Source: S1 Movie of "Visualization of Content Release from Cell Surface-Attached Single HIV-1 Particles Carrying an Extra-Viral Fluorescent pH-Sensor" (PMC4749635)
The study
The authors label HIV-1 pseudoviruses carrying HXB2 Env with two fluorescent markers and image single particles on living cells, to ask where the virus goes and where it fuses.

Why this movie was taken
It follows double-labelled particles on CV1 cells expressing CD4 and CXCR4. Particles were bound in the cold, then imaged at 37°C. Green is EcpH-ICAM, a pH sensor on the outside of the viral membrane: fluorescent at neutral pH, almost fully quenched at about pH 6.3. Red is Gag-imCherry, a marker inside the virus that does not serve as a pH sensor and can be released. Overlap looks yellow. The cells are not labelled. Single focal plane, one merged panel; a grey outline surrounds one particle, probably the tracked one. The methods give one image every 3 s for cell experiments, in recordings of 1 hour; the printed clock starts near 00:45:00, so this is probably an excerpt. Scale bar 7 µm in the first frame; the last frame is corrupted and its time unreadable.

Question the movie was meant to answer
How do the green and red signals and the position of a single particle behave over time, and what does this say about the pH around it?

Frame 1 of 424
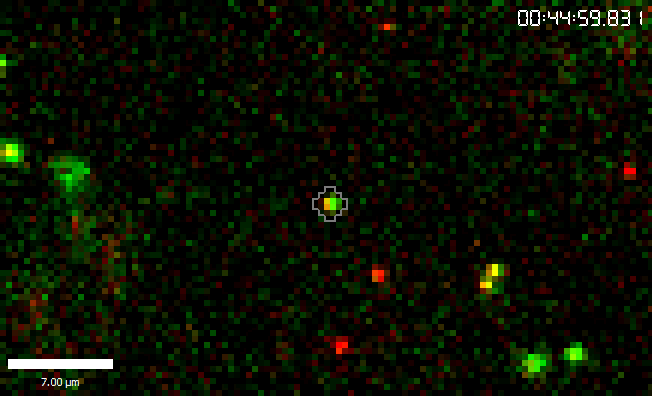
Each HIV-1 pseudovirus here is an Env-studded membrane around a Gag-derived core, sitting on or in an unlabelled CV1 cell. HXB2 Env binds CD4, then CXCR4, and refolds to fuse the two membranes without needing acid, so fusion could occur at the cell surface or after endocytosis. EcpH-ICAM on the virion's outside reports the surrounding pH: bright at the surface or in a neutral vesicle, quenched once an endosome acidifies. Gag-imCherry keeps the particle visible through that quenching, and its loss could mark content release through a fusion pore. The experiment follows which signal changes first, and where.

The outlined particle carries both signals, so its outer face is still near neutral pH and it retains its Gag marker. It could be on the surface or in a vesicle not yet acidified; one plane cannot tell. The small offset between its two signals may be movement between exposures or channel misalignment. Its neighbours differ: some carry both markers, several show only Gag-imCherry, either in acid compartments or made without enough sensor, and others are mainly EcpH-ICAM, perhaps vesicles lacking Gag or virions that have lost it. The diffuse patches at one side are probably cell-associated signal. Histories cannot be read from one frame.

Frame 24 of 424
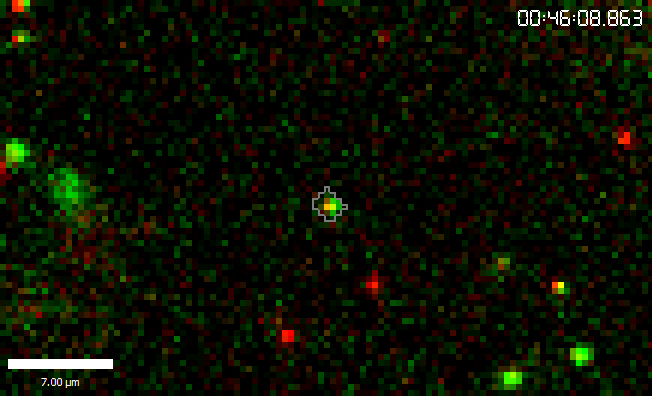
The outlined virion stays near neutral pH and keeps its Gag over these 69 seconds: EcpH-ICAM and Gag-imCherry both persist, with only flicker, so there is no sign of acidification or marker release. It moves only a fraction of a micron, which fits confinement at the surface or in a tethered neutral vesicle.

Its neighbours are more mobile. The double-labelled patch resolves into two virions by 45:24, which end nearly 4 µm apart, both carrying both markers, so separation needs no pH change. One then dims in both signals, more consistent with leaving focus than with quenching, which would spare Gag-imCherry. A Gag-imCherry-only particle travels about 3.6 µm in bursts and pauses, probably inside a motor-driven vesicle; an acidic lumen would explain the missing sensor signal, but so would poor labelling.

Several particles share the tracked particle's signal offset in the same direction, favouring channel misalignment over movement.

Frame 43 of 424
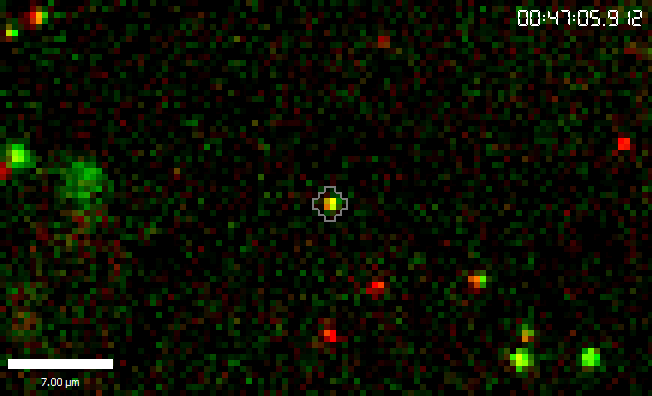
The outlined virion still sits near neutral pH with its Gag retained. EcpH-ICAM and Gag-imCherry persist together while it stays almost in place for another 57 seconds, so neither acidification nor marker release is evident. Persistent confinement still fits the cell surface or a tethered neutral vesicle.

The neighbour that had dimmed regains both signals by 46:27, supporting a focus change over quenching or release, and then drifts about 2 µm. Its former companion moves outward, reverses by roughly 3 µm within 9 seconds around 46:30, then continues to about 1.6 µm from an EcpH-ICAM-rich particle. That reversal suggests transport by opposing motors, probably in a still-neutral vesicle, although surface movement is possible. The Gag-imCherry-only particle pauses until at least 46:48, then covers about 2.8 µm, again stop-and-go.

One correction: the moving virion's offset flips at 46:18, so sequential exposure probably adds to misalignment; it is not evidence of Gag leaving the membrane.

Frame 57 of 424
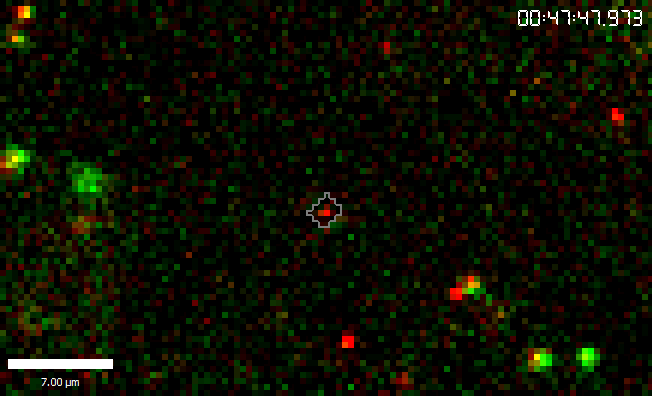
The outlined virion now appears to enter an acidic environment. EcpH-ICAM begins to fall at about 47:33, is near half its earlier level at 47:39–47:42 and reaches background by 47:45–47:48, a decline of roughly 15 seconds, while Gag-imCherry keeps its earlier brightness. EcpH-ICAM-rich neighbours stay bright, so the loss is local. A graded quenching with Gag retained would place the virion in an endosome whose lumen is being acidified, probably toward pH 6.3, without content release. Fusion that dispersed the sensor into a cell membrane is an alternative, though a full pore should also release Gag marker. The sensor is at background in only the last two frames, so sustained loss is still needed. The virion has shifted only about half a micron, so no long run accompanied the change.

Nearby, the mobile double-labelled virion reverses again, covering about 3.4 µm in 15 seconds while still near neutral pH. A Gag-imCherry-only particle drifts slowly until 47:33, then apparently runs about 3.5 µm in 9 seconds to that virion's former companion, fitting motor-driven vesicle transport.

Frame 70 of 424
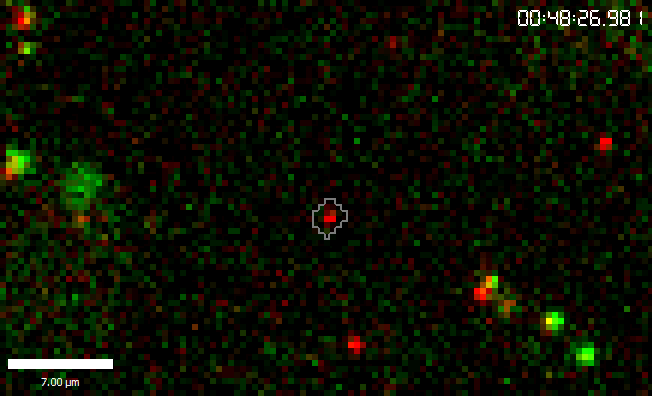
The outlined virion has probably settled in an acidic compartment, because the EcpH-ICAM loss is sustained. Over these 39 seconds, Gag-imCherry stays visible with little or no sensor signal above background, which makes single-frame flicker unlikely. Retained Gag shows no release of marker, and nearby sensors stay bright, arguing against general bleaching. Loss of EcpH-ICAM into a cell membrane is not excluded; recovery of the signal would favour reversible quenching. The virion shifts only about half a micron, so if this is an endosome, it is confined rather than being carried far.

The Gag-imCherry-only particle and the double-labelled virion it reached remain adjacent, drifting about 1.4 µm together. They may be in tethered vesicles. A shared acidic lumen is unlikely while the double-labelled partner's sensor stays bright, although a shared neutral one is possible if the other lacks sensor.

Another Gag-only particle lingers until 48:06, then moves about 1.5 µm within 9 seconds, again fitting stop-and-go vesicle transport.

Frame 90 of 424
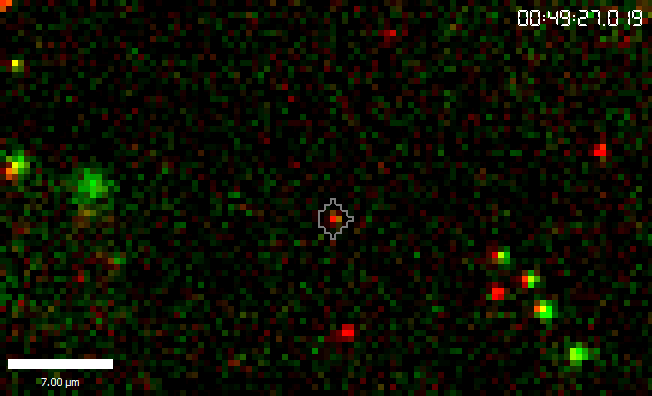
The outlined virion still appears to be held in an acidic compartment: about 100 seconds after the sensor faded, Gag-imCherry persists while EcpH-ICAM stays near background. A slight overlap at 49:06 and 49:27 is no larger than flicker, so it is not evidence of re-neutralisation. With movement of only about half a micron and no Gag release evident, confinement in an endosome remains the best reading, though loss of sensor into a cell membrane is still possible.

The Gag-only particle and its double-labelled partner come apart, weakening the idea of a shared vesicle. They stay close while a dim double-labelled neighbour brightens in both signals by 48:48, probably by entering focus. The double-labelled particles crowd into a chain at 48:57, blurring their identities, then spread until the nearest is about 2.4 µm from the Gag-only one. All keep their sensor, so their surroundings remain near neutral.

The lower Gag-only particle drifts about 2 µm one way, then back, suggesting bidirectional vesicle transport.

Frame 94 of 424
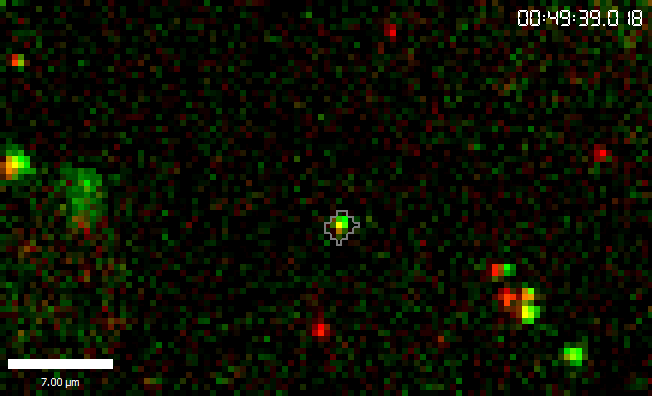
The outlined virion's surroundings appear to return toward neutral pH. After about 100 seconds of near-complete quenching, EcpH-ICAM reappears between 49:27 and 49:30, is at least as bright as at the start of the movie by 49:33, and stays bright through 49:39. Gag-imCherry is unchanged before and after, so refocusing alone is a poor explanation. Recovery to full strength in a compact spot favours reversible quenching over sensor lost into a cell membrane, the alternative kept open in earlier notes. An unseen virion arriving from another plane remains possible, though Gag does not rise as a second particle carrying it would require.

The virion moves only about half a micron, and the switch takes one 3-second interval, much faster than the roughly 15-second loss. An endosome recycling it to the surface, or opening to the medium, would explain such a rapid rise; fusion with a neutral vesicle or loss of acidity by leak is also possible. Viral fusion is not indicated, since Gag is retained and external sensor would still face the endosome lumen.

Nearby, two double-labelled virions and a Gag-only particle draw closer, yet the virions keep their sensor signal. The lower Gag-only particle moves about 1.8 µm, continuing its vesicle-like transport.

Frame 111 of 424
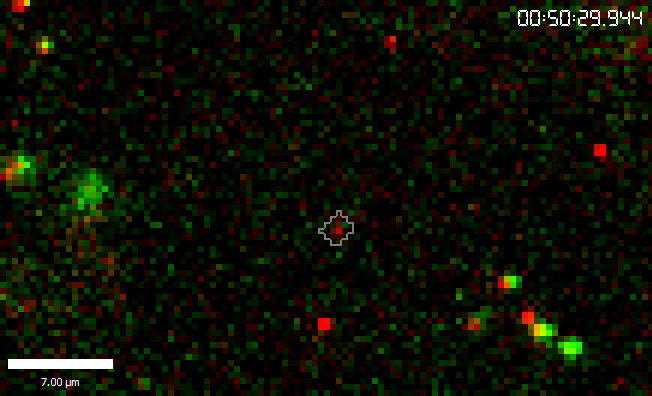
The outlined virion's surroundings appear to turn acidic again, so neutral pH was only a brief interlude. EcpH-ICAM, bright until 49:39, is near background by 49:48 and stays so to 50:30, while Gag-imCherry persists, though faint at the end. Repeated loss with Gag retained strengthens reversible quenching over permanent sensor loss, and gives no sign of full content release. A brief visit by another sensor-bearing particle is still possible.

The neutral phase lasted roughly 10–20 seconds, which narrows the earlier options: stable recycling to the surface fits poorly. More likely the endosome briefly opened to the medium or fused with a neutral vesicle, then proton pumping re-acidified it. The virion shifts only about a quarter of a micron, so no long run accompanies this.

Nearby, the Gag-rich particle moves to the lower double-labelled virion, which approaches the EcpH-ICAM-rich one. A dim particle separates; the others keep their sensor, so the quenching is local. The lower Gag-only particle pauses.

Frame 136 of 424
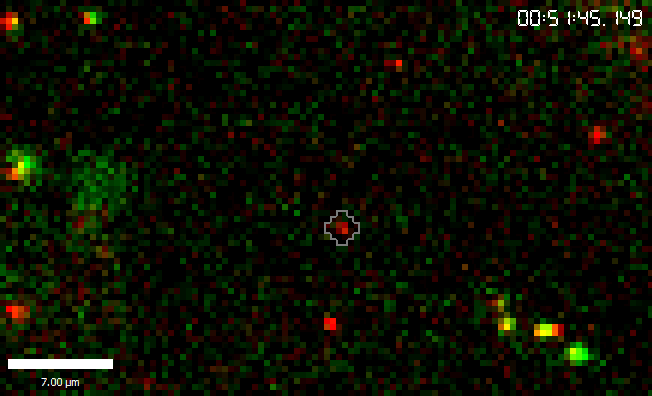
The outlined virion still appears to be held in an acidic compartment. Gag-imCherry persists while EcpH-ICAM stays near background, extending the second quenched phase to about two minutes, already longer than the first. A slight sensor overlap at 50:42 is gone by 50:54, so it does not show a second neutral interlude. With drift under half a micron and Gag marker retained, the virion is probably in a confined, re-acidified endosome, with no sign of full content release.

Nearby, the Gag-rich particle stays with the lower double-labelled virion, closes on it until they overlap at 51:33, then lies on its other side by 51:45. The virion's sensor stays bright throughout, so this contact does not put it in an acidic lumen; the two are more likely in tethered vesicles or simply crossing paths. The upper double-labelled virion ends about 2.8 µm nearer, joined by the dim one, both still carrying sensor. The lower Gag-only particle remains paused.

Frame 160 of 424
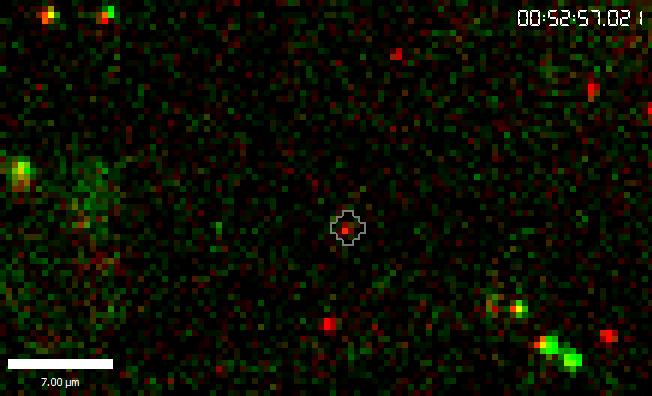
The outlined virion probably remains in the same acidic compartment, and its second quenched phase now exceeds three minutes. Gag-imCherry is still detectable while EcpH-ICAM stays near background; a slight sensor overlap at 51:57 is gone by 52:09, no more than flicker. The virion drifts only about 0.4 µm and its marker persists, so a confined, acidified endosome without full content release still fits best. Fusion that leaves the Gag marker in place would not be seen here.

Nearby, the Gag-rich particle leaves the lower double-labelled virion and sits beside the EcpH-ICAM-rich particle from 51:57 to 52:33, then ends about 3 µm from it. The two double-labelled virions touch at 52:09, part by 52:45, and the lower one moves toward the EcpH-ICAM-rich particle. Sensor signal survives these contacts, so they look like brief encounters between separate carriers or surface particles rather than delivery into a shared acidic lumen. The lower Gag-only particle remains paused, which suggests tethering.

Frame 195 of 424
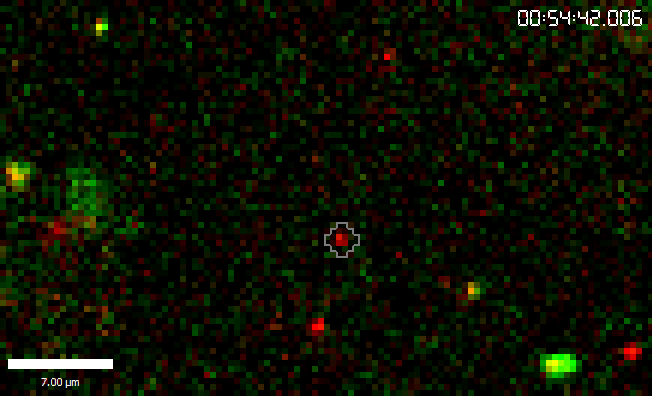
The outlined virion's surroundings appear to swing back toward neutral and then re-acidify a second time, so its endosome is not fixed in an acidic state. After nearly four minutes of quenching, EcpH-ICAM returns within one 3-second interval, between 53:30 and 53:33, stays bright through 54:03, drops to about a quarter at 54:06 and is near background by 54:12. The neutral phase therefore lasts a little over 30 seconds, with an abrupt start and an end spread over about 6–9 seconds.

Gag-imCherry hardly changes throughout, but the recovered sensor is about a third brighter than at the start of the movie. The first surroundings may thus have been slightly below neutral already, as in an early endosome; joining a vesicle with extra sensor is another possibility. Recovery at the same site makes a chance visit by another virion less likely, and shows that the sensor had not been lost into a cell membrane. The endosome probably repeats a transient event, such as opening to the medium, fusing with a neutral vesicle or leaking protons, before its pumps restore acidity. Full content release is not evident. The virion shifts about 0.8 µm only after the second re-acidification.

Nearby, the lower double-labelled virion and the EcpH-ICAM-rich particle part and rejoin, ending overlapped. Both double-labelled virions keep their sensor signal, so this pH swing is local.

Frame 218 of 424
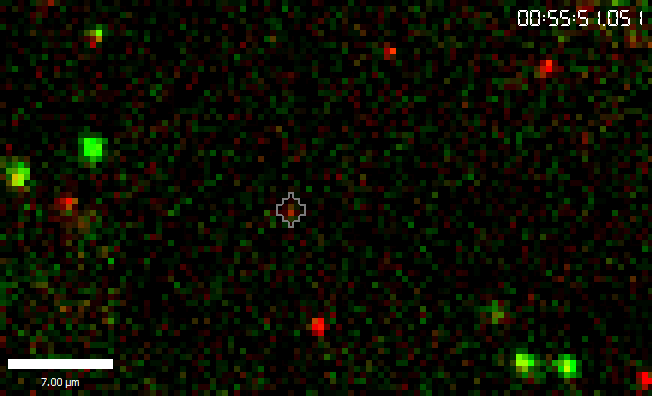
The outlined virion probably travels for the first time inside a motor-driven vesicle, and it does so while its surroundings stay acidic. After creeping under a micron until 55:06, it covers about 2.2 µm in the next 12 seconds, then slows again, ending nearly 4 µm from its start. EcpH-ICAM stays near background, so this displacement brings no neutral interlude, and an acidified endosome released from a tether would explain it. Gag-imCherry survives the run but is faint at 55:51; defocus or flicker could explain that, so it is not yet evidence of marker release.

The diffuse EcpH-ICAM patch sharpens into a compact spot by 55:39 and shifts about 3 µm overall, showing little Gag. Quenching relief alone would not sharpen it, so it is probably a sensor-bearing vesicle coming into focus; my early reading of diffuse, cell-associated signal no longer fits this patch.

The lower double-labelled virion separates from the EcpH-ICAM-rich particle by nearly 3 µm, both still near neutral. The lower Gag-only particle stays paused.

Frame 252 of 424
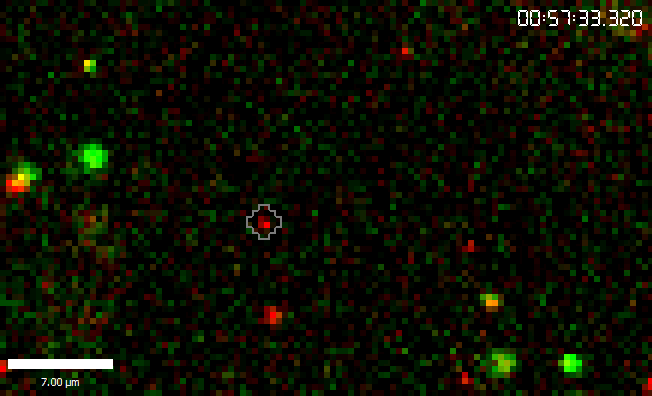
The outlined virion probably stays in an acidic carrier that now wanders, first partly backtracking and then moving outward again. Gag-imCherry is too faint to follow at 56:09, when the outline drops out; at 56:12 the outline spans two faint spots, and one clear Gag spot is followed from 56:15 to 57:33. This return supports the earlier defocus or flicker reading over marker release, provided the track resumed on the same virion. EcpH-ICAM stays near background, so no further neutral interlude is evident about three and a half minutes after quenching. The virion drifts back about 1 µm by 56:18, then covers nearly 2 µm between 56:24 and 56:48 in the direction of its earlier run, and ends about 2 µm from its start, as in a vesicle that repeatedly detaches, reverses and pauses.

The lower Gag-only particle ends its long pause with a 2.7 µm shift between 56:42 and 57:00, suggesting release from a tether followed by motor transport. Another Gag-only particle leaves a pause after 57:00, reaches a double-labelled virion by 57:15 and lies on its other side by 57:33. That virion keeps its sensor signal, so this looks like passing or tethering, not delivery into an acidic lumen.

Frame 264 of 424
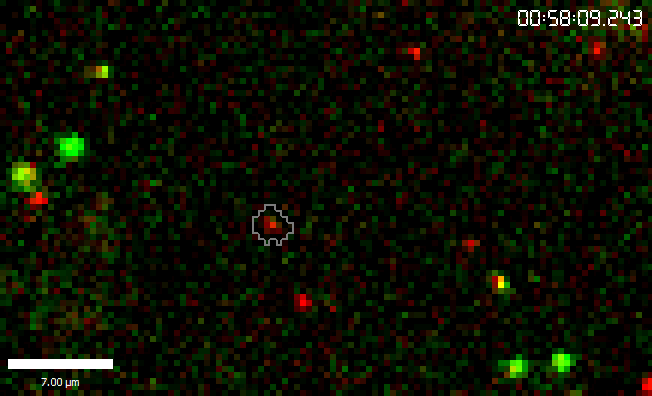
The outlined virion probably remains in the same acidic endosome, now tethered or slow-moving. Gag-imCherry stays detectable throughout while EcpH-ICAM is near background; a trace of sensor overlap at 58:09 is no larger than earlier flicker. The current quenched phase has therefore lasted about four minutes, longer than either previous one, with no sign of full content release. The virion wanders by less than a micron, so its earlier run was followed by renewed confinement without any pH recovery.

Beside a double-labelled virion, the Gag-only particle that had passed it crosses back, covering about 2.3 µm between 57:39 and 57:51, then stays about 2 µm away. Its reversal fits a vesicle pulled by opposing motors, and the virion's bright sensor again argues against a shared acidic lumen. The Gag-only particle nearest the tracked virion advances until 57:45, pauses, then moves again by 58:09, about 2 µm overall. Two sensor-bearing particles approach from about 4.6 to 3 µm apart without quenching.

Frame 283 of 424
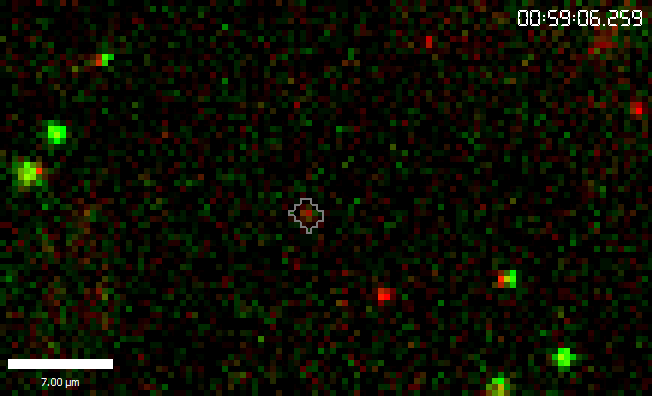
The outlined virion's acidic carrier seems to be transported again, with no sign of a return to neutral pH. The virion stays within about a micron until 58:42, then shifts about 2.5 µm in a single 3-second interval and nearly stops. That is about 0.85 µm per second, a plausible motor speed, and it carries the virion back toward sites it had left, as expected if a motor briefly frees the endosome from its tether. The old site is empty afterwards, so an exchange with a second particle is not needed to explain the jump, though at this frame rate it cannot be excluded. EcpH-ICAM stays near background, extending this quenched phase to about five minutes, and Gag-imCherry remains detectable until it dims at the end; similar dimming reversed before, so this is not yet marker release.

The nearest Gag-only particle advances in steps by about 5.4 µm in the same direction. The neighbouring double-labelled virion barely moves, so stage drift is not the cause; similarly oriented microtubules or local cytoplasmic flow could be.

The Gag-only particle beside the other double-labelled virion moves off and leaves the field after 58:27, while that virion's sensor stays bright. This supports separate carriers. Two sensor-bearing particles separate from about 3 to 4.7 µm without quenching, reversing their earlier approach.

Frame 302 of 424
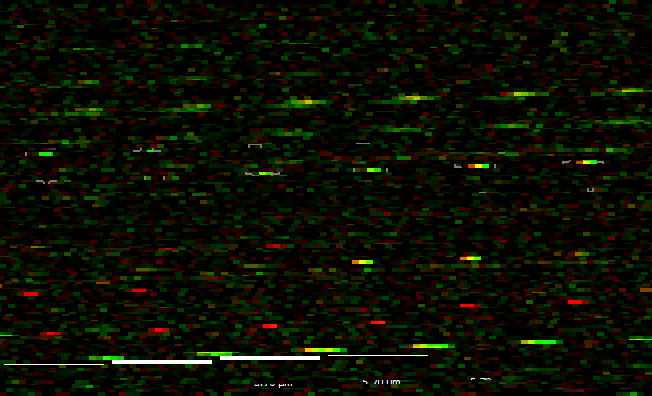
The outlined virion probably remains in its acidic endosome, confined again after the last run. EcpH-ICAM stays near background to the last new image at 1:00:00, taking this quenched phase to nearly six minutes. Gag-imCherry, faint at 59:06, is clearer by 59:15 and persists, so that dimming was not marker release. The virion drifts under half a micron.

The nearest Gag-only particle pauses until 59:15, advances about 3.4 µm by 59:36, slows, then steps about 2 µm further by 1:00:00, fitting stop-and-go vesicle transport. The neighbouring double-labelled virion also moves about 3 µm the same way by 59:54, while a nearby sensor-rich particle stays fixed, ruling out stage drift. Shared microtubule orientation or local flow are possible. The virion's sensor remains bright, so movement alone does not bring acidification.

The current frame is a distorted replay of 53:54, when this same virion was in its second neutral interlude. Its bright sensor is therefore not a new re-neutralisation.

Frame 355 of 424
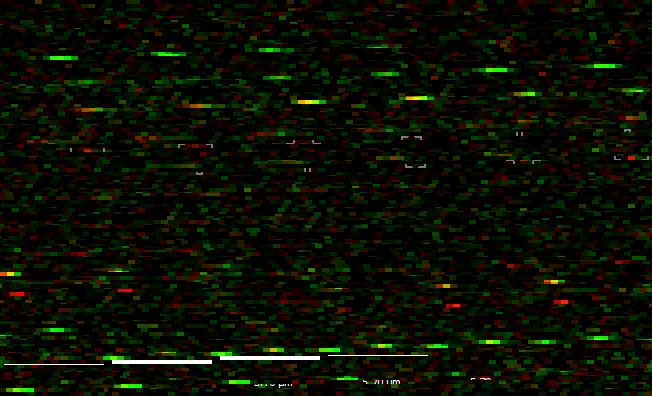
The outlined virion is the same particle as before, passing again through its second return to acid, because these distorted frames replay 53:54 to 56:33 and add no new time. EcpH-ICAM is bright beside Gag-imCherry until the replay of 54:03, about a quarter as strong 3 seconds later, and near background by 54:12. Quenching thus takes about 6–9 seconds, while Gag shows no matching loss. Gag is weakest near frame 346, which corresponds to the dim stretch around 56:06–56:09, and it recurs afterwards, so this is not content release.

The replay also shows again that the pH change comes before long movement: the virion is nearly still while the sensor fades, and its carrier runs about 2 µm only a minute later, at the replay of 55:06–55:18, already acidic.

The sensor-rich particle that seems to appear is the diffuse sensor patch sharpening into a compact spot near 55:39. The double-labelled neighbour moves about 3 µm but stays roughly 10 µm from the stationary Gag-only particle, and it keeps its sensor, so the quenching is local.

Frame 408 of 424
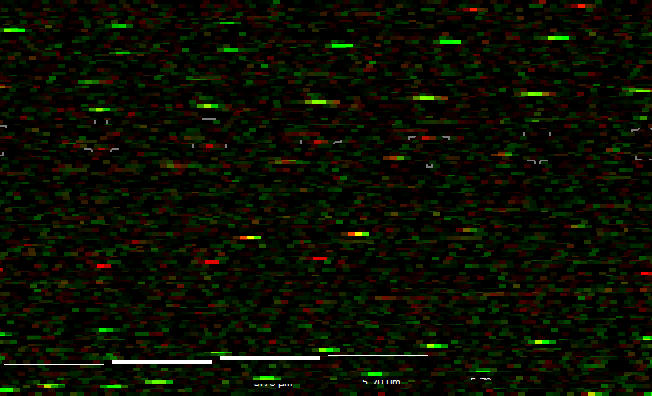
The outlined virion remains in its acidic compartment with its Gag-derived contents still inside, and these distorted frames are a replay of 56:33 to 59:12, so they lengthen nothing. EcpH-ICAM stays near background throughout, matching the five minutes of quenching already counted for this virion. Gag-imCherry is clear around frame 381, fainter at 390 and 399 and visible again at 408, so its dimming is not release.

The virion's 2.5 µm shift falls between frames 398 and 399, the replay of 58:42–58:45, and no sensor signal returns with it. The carrier is therefore moved while it stays acidic.

The weak double-labelled spot that seems to lie beside the outline actually sits about 14 µm away, in the region of diffuse cell-associated signal, so it is neither recovering sensor nor a close neighbour. The Gag-only particle moves in steps toward the double-labelled virion, whose sensor stays bright. The sensor-bearing particle elsewhere keeps its signal while a Gag-only particle touches it near frame 373 and later leaves, which explains its weaker Gag signal at the end. Both contacts fit separate carriers.

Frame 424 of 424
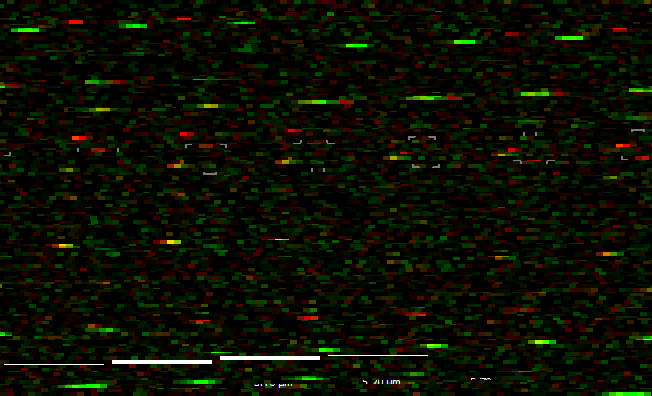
The outlined virion ends the recording still in an acidic compartment, since these last distorted frames replay 59:12 to 1:00:00. EcpH-ICAM stays near background, so the quenched phase that began at 54:06 has lasted nearly six minutes with no third neutral interlude. Gag-imCherry stays detectable to the final frame with only flicker, so there is no evidence of content release, and no later image can test it further. The virion drifts under half a micron, consistent with a tethered endosome.

The brighter Gag-only particle that arrives from frame 419 enters at the edge of the field, about 20 µm from the outlined virion, and the double-labelled spot that seems to lie beside the outline is about 14 µm away. Neither bears on the tracked virion's pH.

Below, the Gag-only particle and the double-labelled virion keep moving in broadly the same direction and end about 6 µm apart, slightly closer than at frame 413. The virion's sensor stays bright, as expected for separate carriers. The upper sensor-bearing particle also keeps its signal, so the tracked virion's quenching remains local.

